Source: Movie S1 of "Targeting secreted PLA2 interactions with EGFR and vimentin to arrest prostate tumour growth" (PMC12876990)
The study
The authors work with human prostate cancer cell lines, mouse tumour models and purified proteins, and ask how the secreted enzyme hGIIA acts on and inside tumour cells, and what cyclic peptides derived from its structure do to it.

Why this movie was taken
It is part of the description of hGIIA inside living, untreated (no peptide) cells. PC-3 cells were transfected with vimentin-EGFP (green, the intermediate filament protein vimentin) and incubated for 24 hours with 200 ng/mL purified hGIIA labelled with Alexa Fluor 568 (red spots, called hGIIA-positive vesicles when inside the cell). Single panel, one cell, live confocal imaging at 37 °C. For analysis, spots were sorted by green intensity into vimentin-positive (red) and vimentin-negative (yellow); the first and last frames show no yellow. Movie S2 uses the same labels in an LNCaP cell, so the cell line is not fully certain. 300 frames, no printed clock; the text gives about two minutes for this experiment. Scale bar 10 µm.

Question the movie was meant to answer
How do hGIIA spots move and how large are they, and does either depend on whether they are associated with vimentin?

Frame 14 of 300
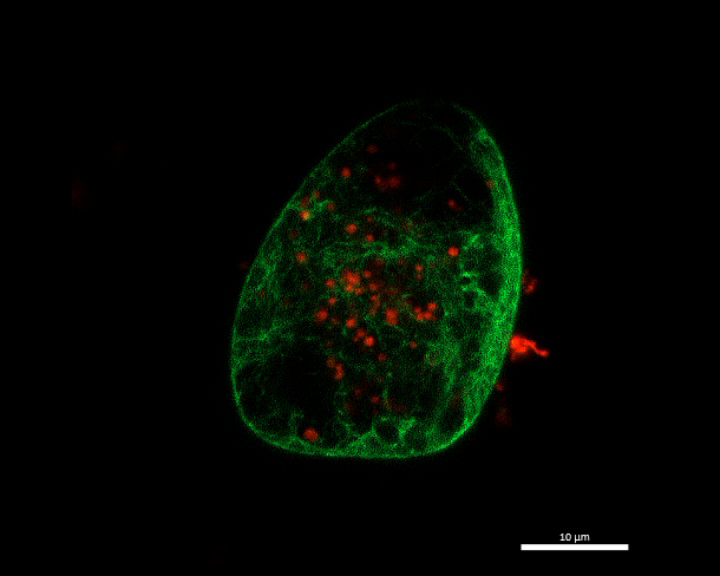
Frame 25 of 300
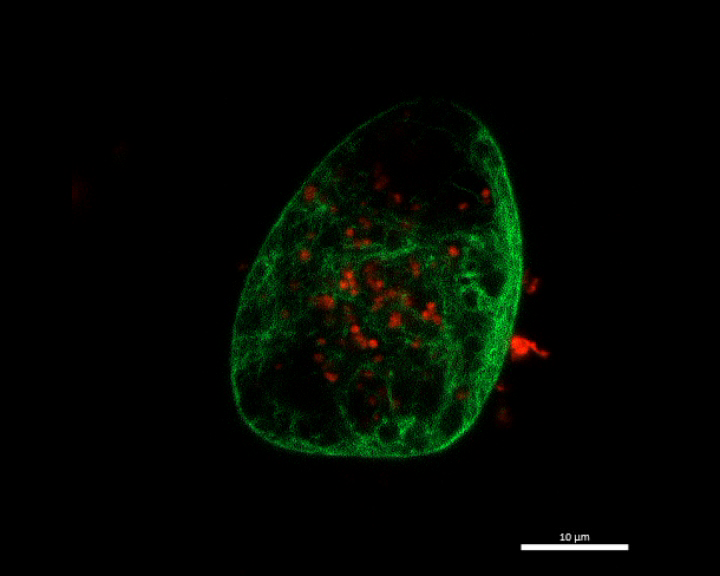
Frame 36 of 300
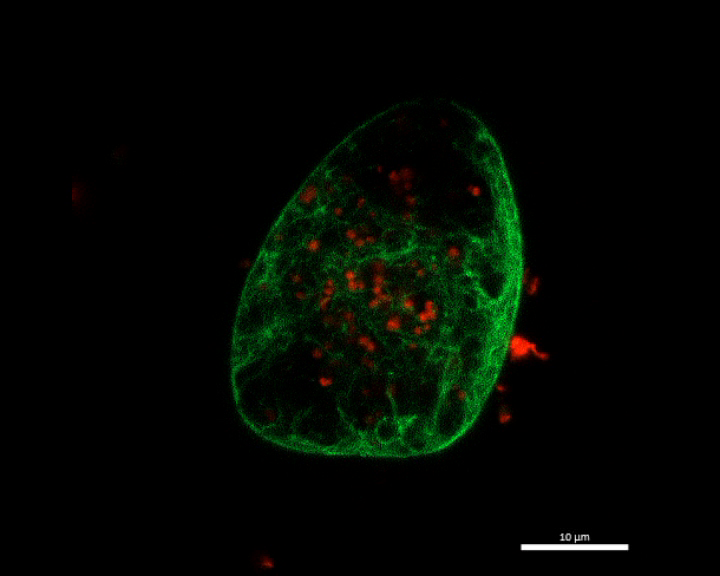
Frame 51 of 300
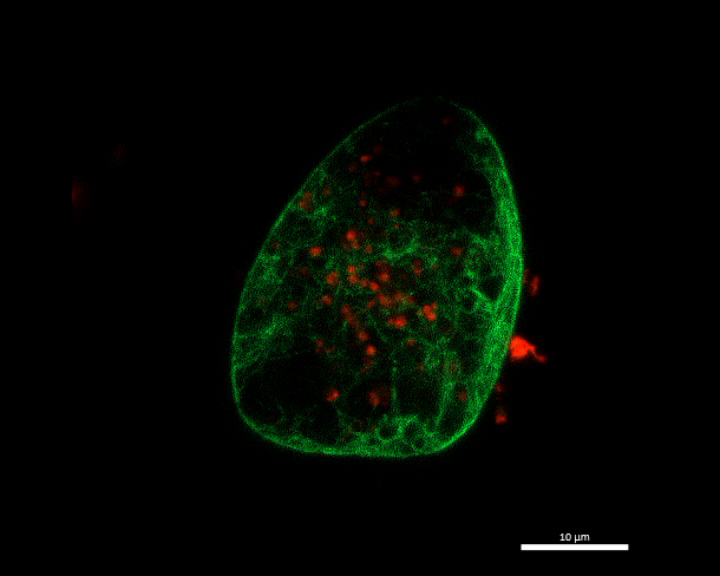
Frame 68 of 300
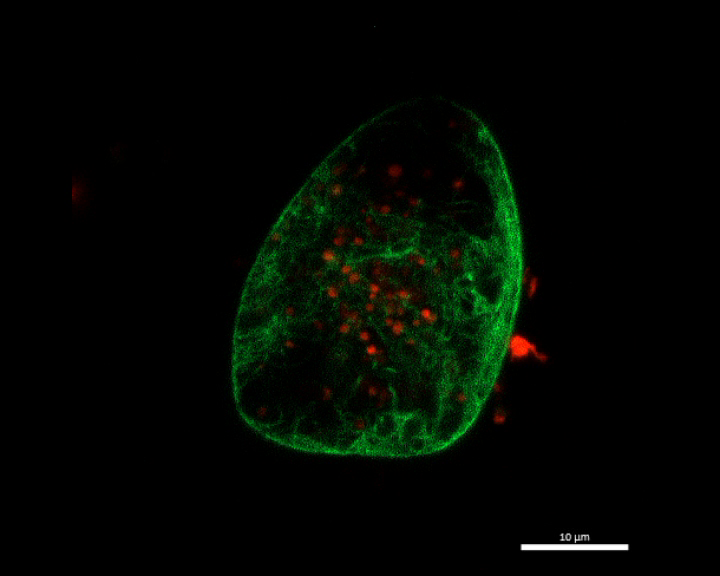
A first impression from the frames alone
The vimentin loop seems to contain faint hGIIA signal long before a sharp spot appears in it. Seen: a faint hGIIA haze lies in or against an oval vimentin outline at nearly the same place in many early frames (about 9-77). The outline is clearest with a dim interior at frames 103-140. A sharp spot appears there by about frame 146, and one or two spots remain near this site to the end. Inference: the loop may be a long-lived basket whose content rises into focus, or a larger compartment with dilute hGIIA that later condenses or is replaced. Either would make the caging older and longer than the notes, which begin it around frame 140, imply.

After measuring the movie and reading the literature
Faint enzyme signal precedes spots beside vimentin loop
In one cell, a weak red enzyme signal is present in and beside a small vimentin loop well before bright spots appear there, but the loop lasts no longer than ordinary filament mesh and the movie cannot show that the early signal and the later spots are the same captured cargo.

Two things must come first. The movie has one plane and no membrane marker, so whether vesicles move into focus cannot be tested. And whether one vesicle or several made the early signal depends on how tracks are linked: strict linking gives a series of short tracks, looser linking joins them into one spanning frames 7-138. My conclusions concern one site in one cell.

The first reader saw something real. A weak hGIIA signal is present beside the lower flank bundle well before bright spots appear. After bleed correction, red at the site averages 9.6-14.6 over frames 21-77, against a cell median near 1.7, and about 38 at frames 141-150. The bright flank and three of three other vimentin rings show essentially no red, so this is not vimentin leaking into the red channel. Frames are not duplicated and drift is small.

The step to an old, lasting cage is not supported. The oval is clearest only around frames 96-128. The mesh at this site loses its pattern at the same pace as 30 random patches of the cell. While the oval is clear, at frames 106-112, the brightest red lies outside its right limb. Later, vesicles visibly arrive across the left limb, so the site is not sealed then. Nor is its occupancy unusual: 6-9% of sites are occupied at least as continuously.

The sharp spot forms at frames 139-143, as two peaks become one. Brightening like this is common: 41 of 191 long tracks more than double within 15 frames, without a clear preference for vimentin-rich surroundings. One measurement goes against a simple focus change: total signal here rose only 1.47-fold, below the 10th percentile (1.6) of 69 doubling tracks. Two vesicles meeting, or some compaction, would fit that better. The cause is untested.

Vesicles do linger after frame 140, when the site exceeds all 186 neighbouring positions. This is compatible with the source paper's population finding that vimentin-associated vesicles are slower and with earlier work in which vimentin hinders caveolin-1 vesicles. The source does not follow this loop: Fig. 6e shows the same cell unmarked, and Fig. 7, Fig. S5 and the Appendix passages add nothing on it. The one further vimentin-labelled cell shows no comparable loop in the frames viewed.

Inference: ordinary vesicle traffic, focus changes and encounters in a remodelling mesh, about 65%; a lasting basket, about 15%. Dating the caging back to frame 9 is not justified.

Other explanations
1. Long-lived vimentin basket holding one hGIIA cargo: about 15%. For: red over 3 almost continuously (longest run 296 frames); one permissive track spans 7-138. Against: outline no more lasting than mesh; 8.5% of cell sites have an equal or longer run (6.4-8.9% across thresholds); some red lies outside the limb; later arrivals.
2. Dilute compartment that condenses: about 10%. For: rms radius falls 5.58 to 4.45 px at frames 139-147, and total rises less than in other doubling events. Against: total still rises 1.47-fold, and the frame 21-77 haze carries about a third of the frame 141-150 signal. Confocal sectioning prevents a mass balance.
3. True fusion at 138-141: about 25% as a component of the best explanation. For: two peaks become one, and the modest rise in total fits two blobs already counted in one disc. Against: overlap in projection looks the same.
4. Bleed-through, noise or display artefact: under 3%; flank and 3 of 3 empty rings show no excess.

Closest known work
Nearest outside paper: PMC7650580 (opened, passages): vimentin filaments hinder Cav-1 vesicle motility in live vimentin-GFP cells, and its authors cite their own earlier work calling vimentin a "cage". Same network restriction; differs in cargo and, in the passages read, in showing no single loop with faint-then-sharp content.
PMC12876990 (source, opened): same cell, population slowing called caging; no single-site time course.
PMC10505911 (opened, passages): vimentin anchors ER and endolysosomes near the nucleus; retention, not a loop.
PMC9885066 (opened, passages): cage-like vimentin around Salmonella vacuoles over hours, with 3D-SIM; larger and slower.
PMC13222947 (opened, passages): restates slower, smaller vimentin-bound hGIIA vesicles and studies lipid droplets.
PMC3938729, PMC3423045: search abstracts only.
Left as new: only a time course at one site, with no new mechanism shown.

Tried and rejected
Bleed-through, drift, duplicate frames: rejected. My own first reading, a relay of separate occupants before frame 138: withdrawn, because looser linking joins the tracks. Tracker positive control: stationary debris outside the cell is followed for all 300 frames with gap closing but only 228 with strict linking, so strict tracks are partly fragmented. Template test used frames chosen as clearest; replaced by the lag test against 30 random patches. Fixed-mass condensation: disfavoured, not excluded. Exceptional occupancy: not found. The loop path and ring positions were set by eye; the debris drift estimate was unreliable and unused.

